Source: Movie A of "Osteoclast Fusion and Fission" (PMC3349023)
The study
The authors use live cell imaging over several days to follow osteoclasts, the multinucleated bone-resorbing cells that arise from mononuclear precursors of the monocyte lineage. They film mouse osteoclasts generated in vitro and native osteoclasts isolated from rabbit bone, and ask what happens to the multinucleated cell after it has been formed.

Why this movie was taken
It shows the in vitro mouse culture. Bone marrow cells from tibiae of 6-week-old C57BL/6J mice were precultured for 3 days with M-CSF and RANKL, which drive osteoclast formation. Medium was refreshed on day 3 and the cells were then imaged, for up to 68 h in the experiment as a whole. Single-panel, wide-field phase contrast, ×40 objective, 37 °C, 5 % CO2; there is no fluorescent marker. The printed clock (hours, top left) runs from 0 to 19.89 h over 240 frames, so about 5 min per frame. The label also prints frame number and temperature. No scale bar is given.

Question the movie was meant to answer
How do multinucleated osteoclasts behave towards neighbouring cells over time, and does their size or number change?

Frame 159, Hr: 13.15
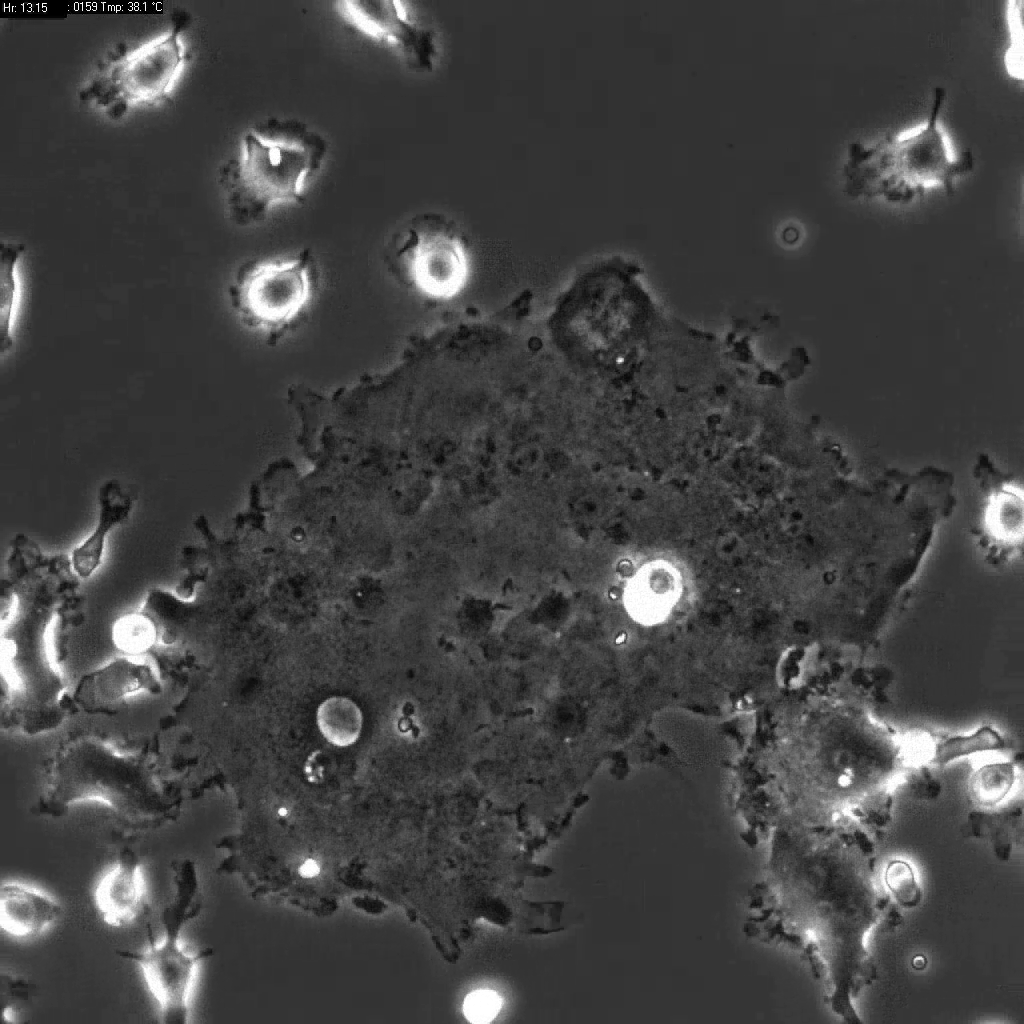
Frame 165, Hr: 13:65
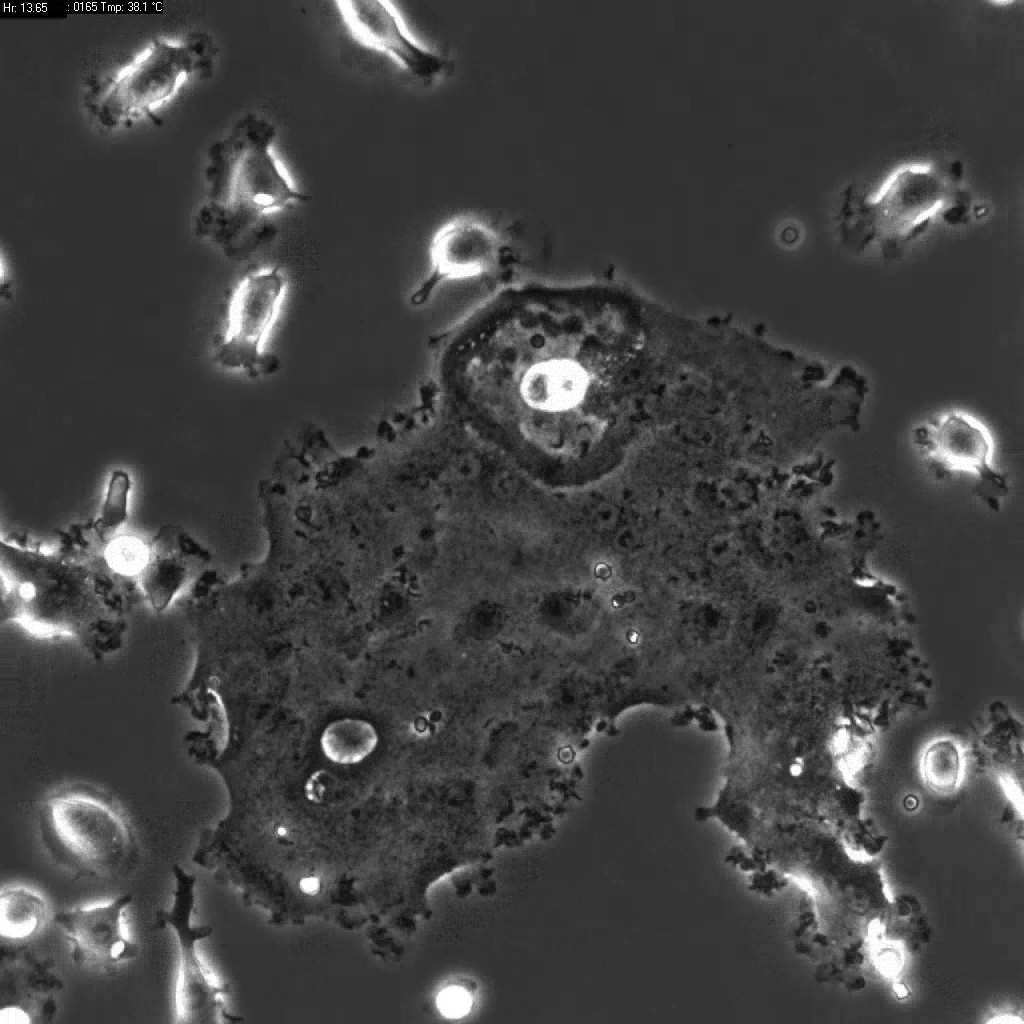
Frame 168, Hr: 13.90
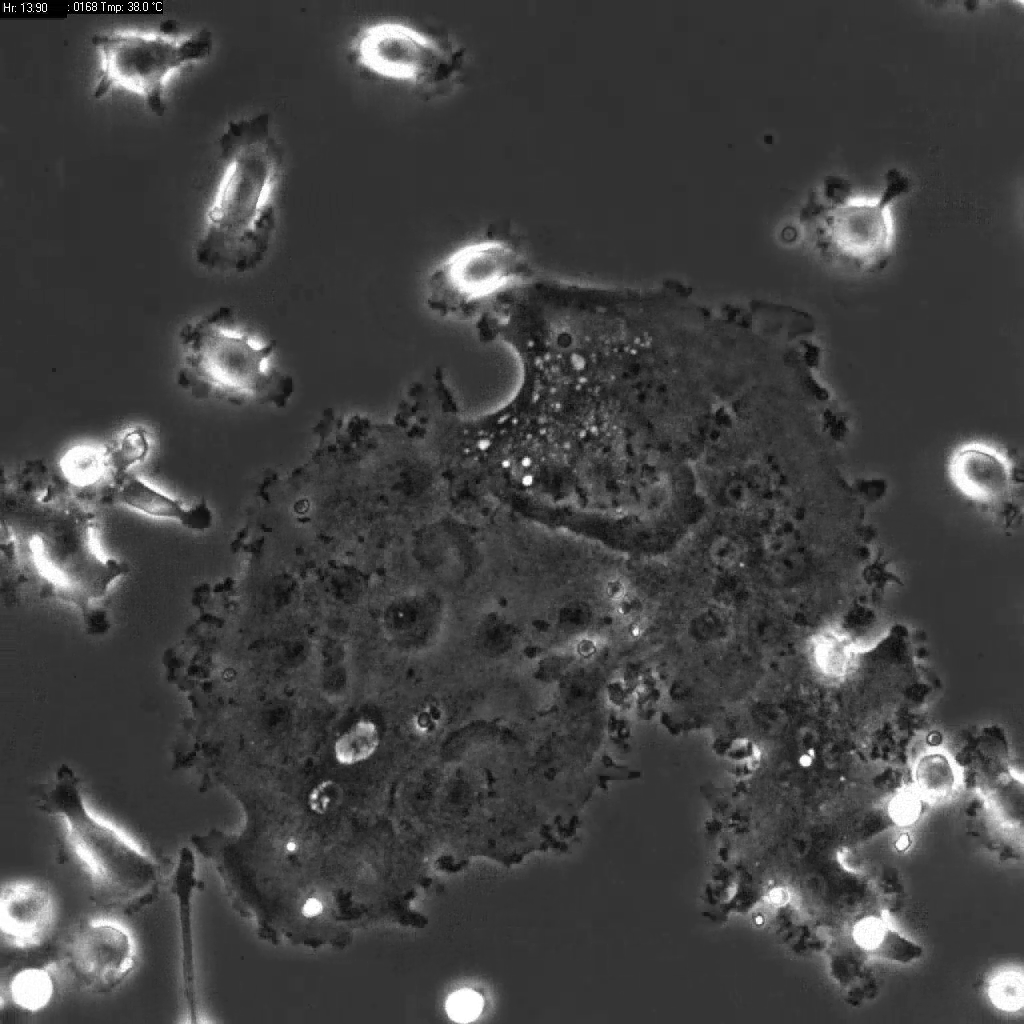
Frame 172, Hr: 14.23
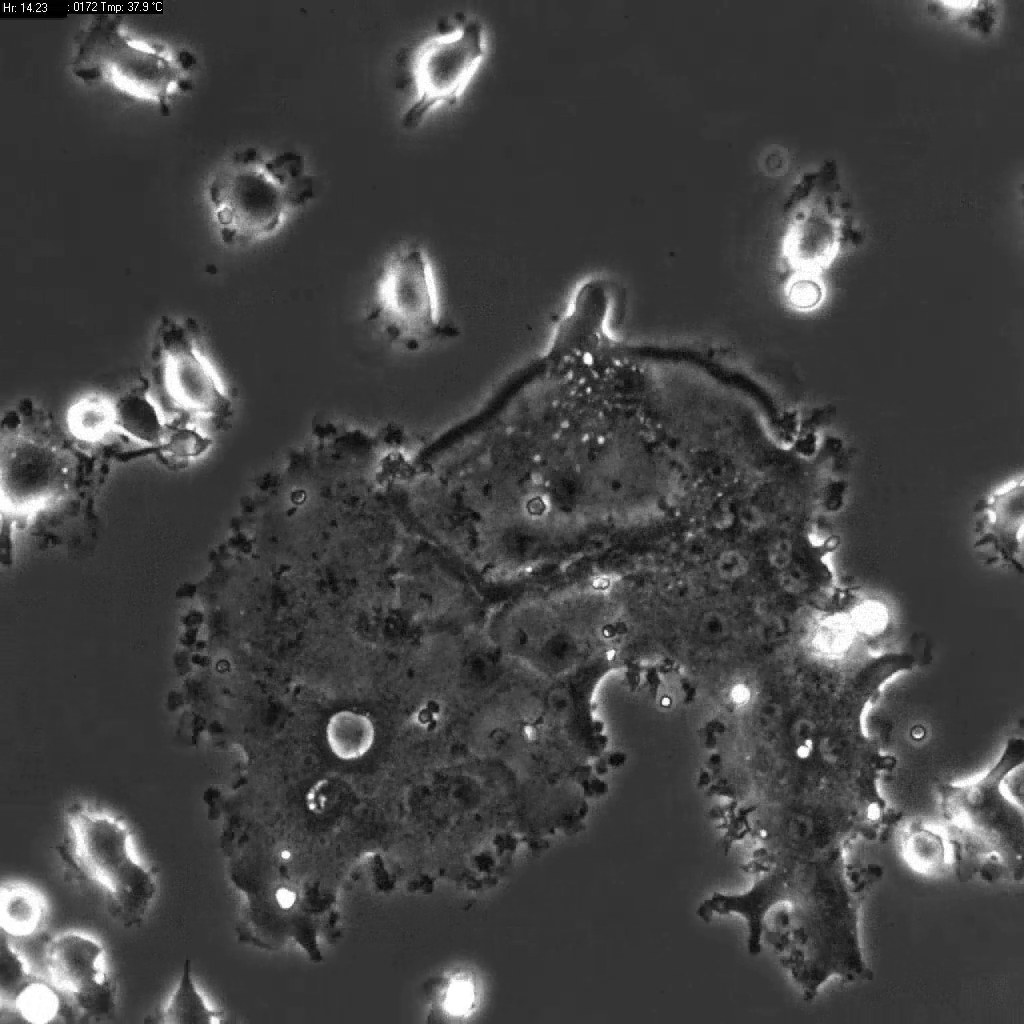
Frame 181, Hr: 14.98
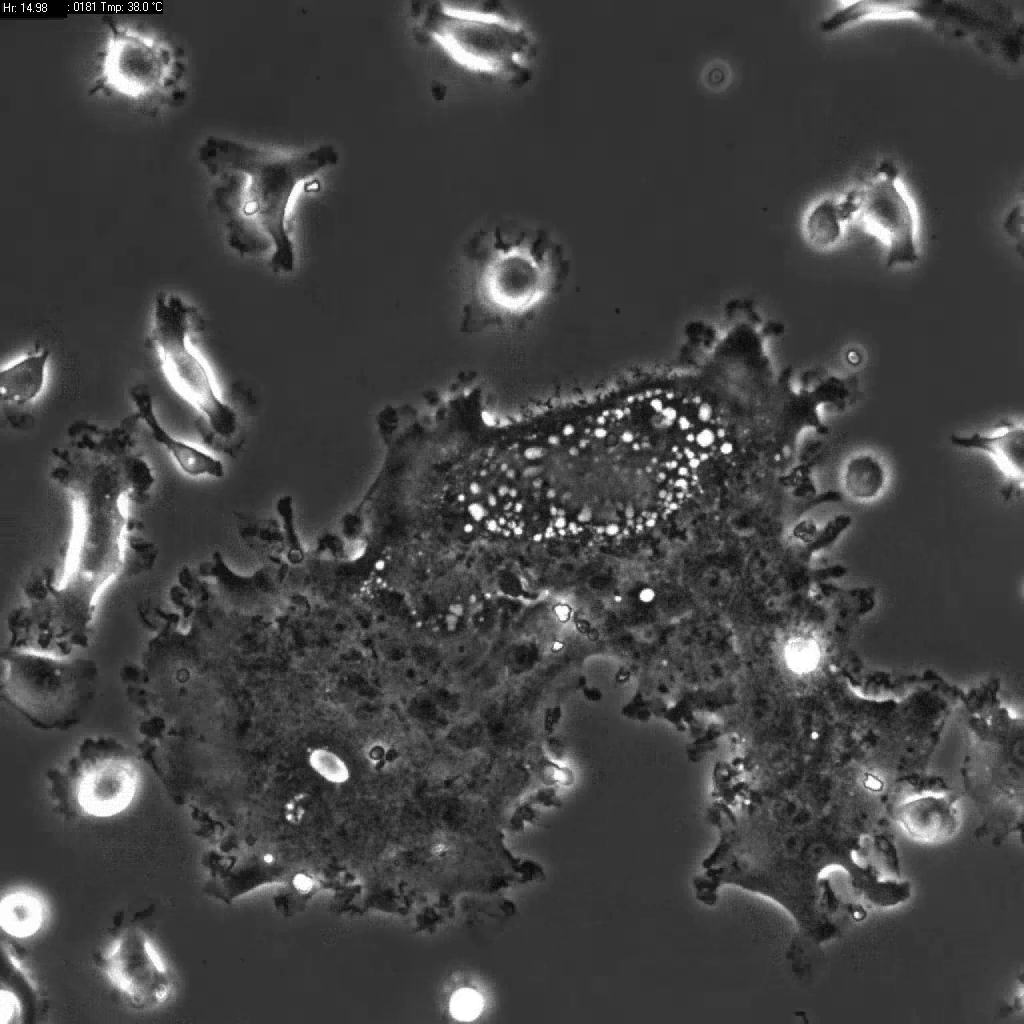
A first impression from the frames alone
One small marginal disc appears to seed a sequence of rings, travelling bands, a vesicle corona and finally a stable domain. Seen: a dark-rimmed disc appears at the upper edge at about 12.8 h, roughly doubles in width, breaks open at 13.7-13.9 h, leaves an inner arc that moves inward, becomes a nearly closed belt by 14.2 h, gains a vesicle ring from 14.4 h and lies where the clear domain later forms. Earlier discs collapsed within minutes and left only vesicles. Inference: a normally transient ruffle or podosome ring may have crossed a threshold and converted into a long-lived compartment. That sequence over about 7 h is not explained by the background.

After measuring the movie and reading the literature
A clear domain built in two steps
In one giant bone-eating cell, an edge disc widened and broke up, a ring of vesicles then formed inside the area it had spread over, and a separate later wave enlarged the small calm centre of that ring into a lasting clear domain.

Osteoclasts on glass arrange podosomes in clusters, rings and belts, and circular ruffles elsewhere collapse into fluid-filled vesicles. The first reader proposed that one marginal disc converted into a lasting compartment. The tests that would settle it, actin and membrane markers and many cells, cannot be run here. The one direct test, the kymograph, goes against unbroken conversion below and is undecided above.

The disc is real. It is absent at frame 154 and clear at 156, doubles its median rim radius from 44 to 91 px by 165, opens at 166-168 and becomes part of a nearly closed outline by 171-172. Vesicles then gather into a corona by 180-182.

The lower boundary is not one structure. The first arc breaks up from 173 and is gone by 179-180. A new arc shows at 187-188 and fades; another starts lower right at 192 and moves outward, and the clear area opens behind it. Yet the domain is not built from nothing. The corona's upper vesicle row and smooth core run on from about 177-180 into the final domain. The first belt's outline at 172 covers 0.83 of the final domain, the corona 0.65, the late wave area 0.30, the original disc at 156 none. The outlines were hand-drawn and the 172 outline is large, so this supports a shared site without proving descent.

The domain is not a display effect: its frame-to-frame change falls from 24.0 to 5.9 while a control patch in the left lobe stays at about 18-22. It lasts to the end, about 3.6 h.

A disc alone is not enough. Of three discs seen before the domain in this cell, one was followed by it; of the other two, one spread to the cell edge and one collapsed in 15-20 min. Two more discs came later. Neither of the two other movies shows the sequence, although small discs could be missed in Movie C.

I therefore favour two-step assembly: a first ring wave, a vesicle corona, then a second wave that enlarges the corona's core. The order is seen once; the actin identity of the bands, the nature of the vesicles and any causal link are untested. The source paper uses this movie for fusion, and none of its eight figures shows the event. Ring-to-belt maturation, domains made by actin waves, and pinned or collapsing ruffles are in print. What remains new is small: their order in one osteoclast, with the possibility that vesicles mark the site for the next wave.

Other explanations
1. One seed converted without a break, as the first reader proposed (about 12 %). For: outline 172 covers 0.83 of the domain, corona 0.65, upper wall continuous from 177-180. Against: lower arc lost, new arcs from 187; the disc of 156 covers 0.00 and that of 165 0.20; 2 of 3 pre-domain discs led to no domain.
2. Independent waves with chance overlap (about 15 %). For: discs recur in this cell; the last arc starts lower right. Against: it merges with the existing core, and the 187-188 arc follows the corona's border.
3. Vacuolation or stress with the domain a by-product (about 8 %). For: vesicles late; Movie B vacuolates late. Against: sharp clearing behind a moving band while the left lobe stays active.
4. The bright round cell triggers the disc (about 3 %). Over the disc at 162-165, but the disc is visible at 155-156. It could still affect rim opening; untested.
5. Splice, focus or display artefact (about 2 %). Minimum frame difference 7.2, background median 52-59.

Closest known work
Nearest: PMC5979552 (opened, passages): osteoclasts on glass go from podosome cluster to ring to belt, and actin waves are proposed as the sealing zone's origin. Same: ring-to-belt order. Differs: review of marked actin; the passages read do not describe disc, vesicle corona and second wave in one cell.
PMC12111861 (opened, passages): actin waves separate inside from outside and create membrane domains, with extension to osteoclasts proposed. Same: a wave opening a domain. Differs: direct evidence is mainly frustrated phagocytosis in macrophages.
PMC5481797 (opened, passages): circular dorsal ruffles start at a spot, appear as a dark ring in phase contrast, collapse into macropinosomes, or become pinned at the cell boundary and live longer. Same: look, vesicles, transient versus pinned. Differs: fibroblasts.
Not opened, search results only: PMC1779809, PMC4289068, PMC5550915.
Left as new: the two-step order in a single phase-contrast osteoclast, n = 1.

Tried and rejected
My first draft said the domain opened in a neighbouring place from a separate wave; the footprint overlap and continuous upper wall forced me to narrow that. Dark-band detector: fires on ordinary ruffles in many of frames 1-154, no usable count. Darkest-row test along fixed columns: dark minima of 33-50 grey occur with and without a visible arc, so it does not decide arc presence. Whole-cell smooth-patch and vesicle fractions: noisy, did not isolate the visible domain. Frame-to-frame correlation: core 0.35 at 190 to 0.39-0.53 at 210-235 with 0.35 at 220, weak and not relied on. No physical scale is used; sizes stay in pixels.

